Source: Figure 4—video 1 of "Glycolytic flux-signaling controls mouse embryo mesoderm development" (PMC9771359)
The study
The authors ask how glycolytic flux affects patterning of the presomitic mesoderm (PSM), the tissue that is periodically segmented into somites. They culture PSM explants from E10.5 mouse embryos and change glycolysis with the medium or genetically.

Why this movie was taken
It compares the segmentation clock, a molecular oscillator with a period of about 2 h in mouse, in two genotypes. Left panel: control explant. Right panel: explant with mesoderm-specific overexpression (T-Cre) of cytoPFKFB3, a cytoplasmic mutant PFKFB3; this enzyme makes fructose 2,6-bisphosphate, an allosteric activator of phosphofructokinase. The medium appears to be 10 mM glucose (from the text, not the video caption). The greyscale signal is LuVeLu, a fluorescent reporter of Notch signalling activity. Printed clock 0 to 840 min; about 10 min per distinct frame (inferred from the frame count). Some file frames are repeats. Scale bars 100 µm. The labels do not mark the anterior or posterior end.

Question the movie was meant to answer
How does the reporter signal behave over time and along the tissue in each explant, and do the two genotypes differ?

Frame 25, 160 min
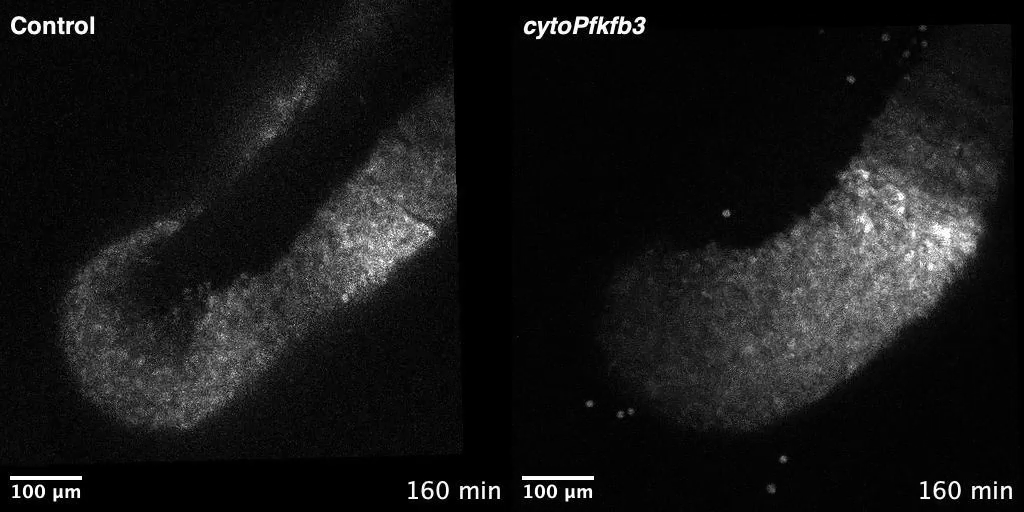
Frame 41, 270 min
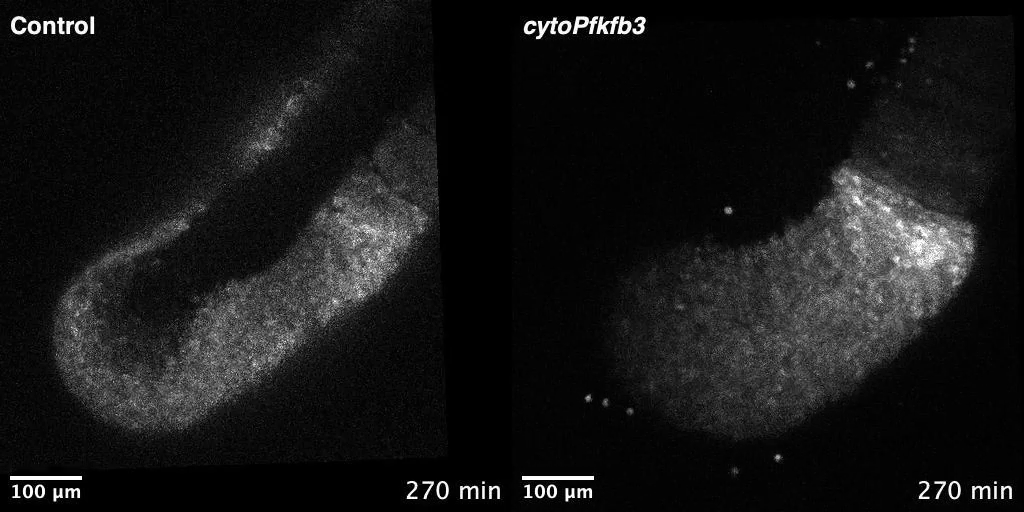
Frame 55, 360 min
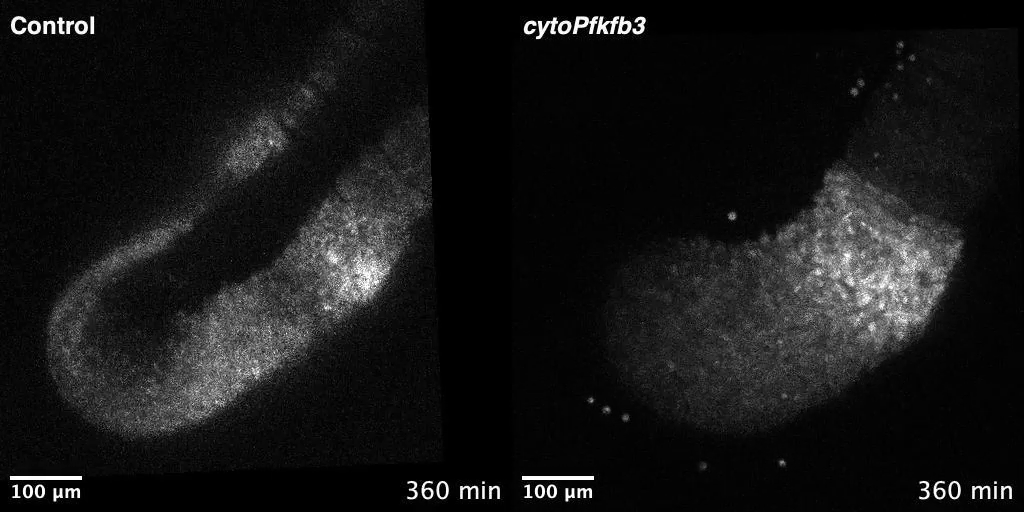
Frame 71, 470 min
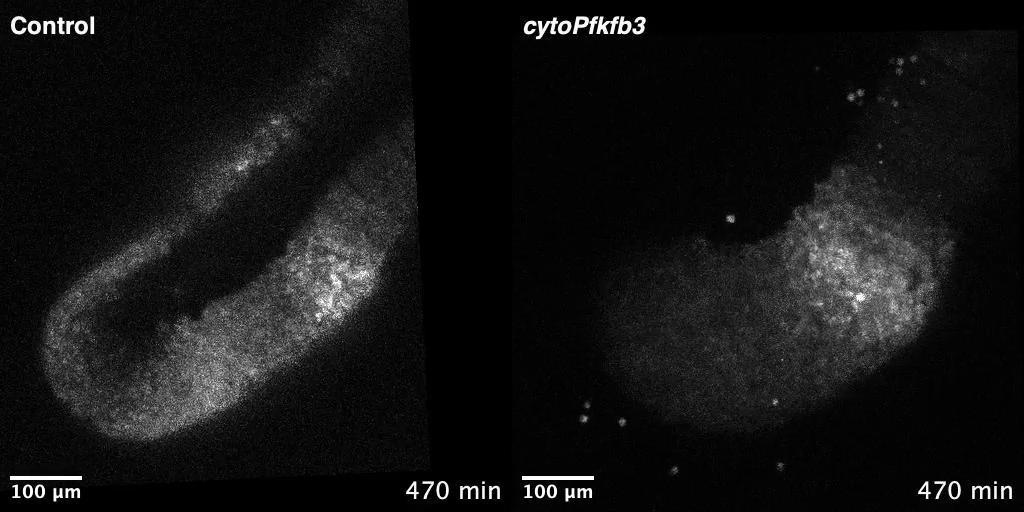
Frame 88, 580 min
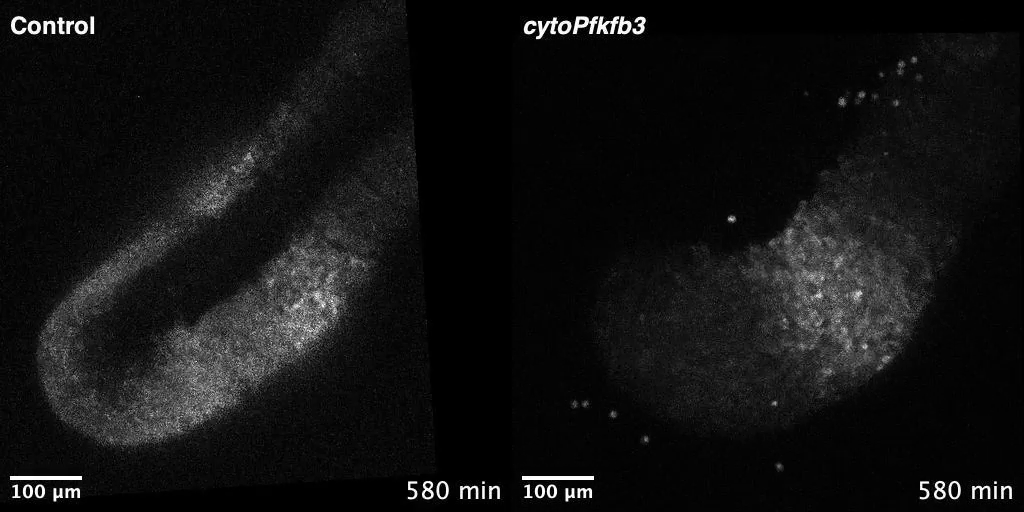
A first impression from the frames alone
Faint boundary-like lines appear after the slow Notch steps but do not open into clefts. Frames: a fine dark line parallel to the border sets off a thin anterior strip at about 170-270 min, then blurs as that strip fades. A second feature, a thin curved bright rim with a dimmer band behind it, appears at about 450-580 min, runs toward the outer edge, then fades. Control clefts sharpen and persist. Inference: each slow rise may start boundary specification, with Notch on/off apposition and perhaps local cell alignment, while later separation or epithelialisation fails. That would place part of the segmentation defect downstream of the clock. A fold or surface layer in focus could look similar.

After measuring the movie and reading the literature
Faint Notch-edge lines that never fully open
In one mouse explant engineered to raise glycolysis, two faint lines form at the retreating edge of the Notch reporter and neither reaches the depth and persistence of two control clefts, but the movie cannot tell failed segment boundaries from the edge of a fading signal.

In a mouse tail explant, a somite separates when cells at the front of the Notch/Mesp2 domain form a boundary that then opens. The first reader saw two faint lines in the cytoPFKFB3 explant and proposed that boundary formation begins but separation fails.

What could not be tested comes first. The reporter shows Notch signalling, not membranes or boundary genes; there is one explant per genotype and no other movie. Whether either line is a specified boundary, and why it does not open, is therefore unknown.

What is seen: the first line is real. It stands above equivalent searches in 29 of 30 frames from 150 to 440 min, longer than the reader thought. But as a true gap, darker than both sides, it exceeds tissue texture in only 1 of 60 frames, and it shrinks from about 12% to nothing. It becomes the crisp front of the Notch domain. The second feature is a curved bright rim, clear at about 420-620 min, with a partial dark gap behind it of 13-18% at 250-540 min, above texture in 20 of 30 frames by one measure and none by another, closing by 550 min.

None of these two lines reaches the 25-30% depth of two control clefts, one of which holds it for about five hours. A third control line, visible by eye, also failed my measure, so the contrast is 0 of 2 against 2 of 3. Poor visibility does not easily explain the first line: an older cleft in dimmer mutant tissue stays measurable until about 600 min, and artificial 20-30% gaps placed on the line itself are recovered. A gap lying obliquely or in another plane would still be missed.

I think the lines are mainly the retreating edge of the reporter domain, the first perhaps covering a weak boundary; the rim fits this less well and could be a fold or a boundary that closed. The reader's downstream mechanism is not supported over others. T-Cre explants still make about four somites (Fig 4E); the clock stops (Fig 4G), patterning genes fall and the newest Uncx4.1 stripes look weak (Fig 5), so weak specification predicts the same picture. Zebrafish clock mutants show defective boundaries after low-amplitude cycles, and chick cleft defects come with altered clock genes.

The paper reports fewer somites and clock arrest, not these lines. Deciding test: 3D membrane or F-actin imaging with LuVeLu in several explants, then Mesp2, Uncx4.1 and fibronectin staining at about 200, 400 and 550 min. A Mesp2 limit at the lines without separation would support the reader; a full cleft in another plane would refute it.

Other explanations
1. Real boundary, oblique or out of plane in this view: 22%. For: T-Cre explants still make about 4.2 somites against 5.2 in 12 h at 10 mM (Fig 4E), so several boundaries are expected; control C2 also fails the metric. Against: M0 stays measurable in this view.
2. Reader's mechanism, specification succeeds and separation fails downstream of the clock: 10%. For: L1's gap shrinks, and the rim's partial gap closes by 550 min. Against: oscillations cease in the paper's kymograph (Fig 4G); patterning and Wnt-target genes fall; by my eye the newest Uncx4.1 stripes in Tg explants are weak at 10-25 mM (Fig 5A,B, HprtCre), so specification itself may be weak.
3. Surface fold or compression: 8% overall, higher for the rim alone, which curves to an outer-edge hole beside a detached bright block. Against for L1: straight across the tissue.
Rejected: noise, drift, repeated frames.

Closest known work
Nearest, opened: PMC9771359 (source): same movie, fewer somites and clock arrest. Left as new: only the two transient lines and their measured failure to reach control depth, in one explant.
PMC12448123 (passages opened): same transgene at 2 mM glucose; slower clock, somite size measured, Dkk1 rescue; no failed clefts in passages read.
PMC10576776 (passages opened): zebrafish clock mutants; low-amplitude cycles precede defective boundaries. Same kind of link; different species and cause, with many boundaries scored.
PMC9266262 (passages opened): chick; fibronectin/actomyosin disruption gives defective clefts and also alters meso1 and clock genes.
PMC5953544 (passages opened): normal mouse segment border via Tbx6/Mesp2/Ripply2.
PMC4299275 and PMC5337618 (opened): nothing on this point in passages found.
PMC6514426 (abstract only): Xenopus CEP3, physical separation but not specification. PMC6011172 (abstract only): boundaries fail with normal oscillations.

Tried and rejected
Against my reading: the first dip metric gave L1 values at or below the null median at most times and lost C1 (flanks too wide for a narrow strip on a step); C2 not recovered on two attempts; a line searched midway between M0 and L1 ('mid') rose above null at 360-400 min (log 13% and 9% vs 6-7%) but not consistently, so the segment count there is unresolved; log and raw measures disagree for both lines (L1 log yes, raw no; rim band raw yes, log no). My first draft said the rim's dark band was at null level; a check shows that is wrong for the raw measure. Injection beside L1 overlapped unmodified texture at one site at 400 min, so I repeated it on L1 itself. Local-contrast images exaggerate darkness beside a step; depths were taken from raw profiles.

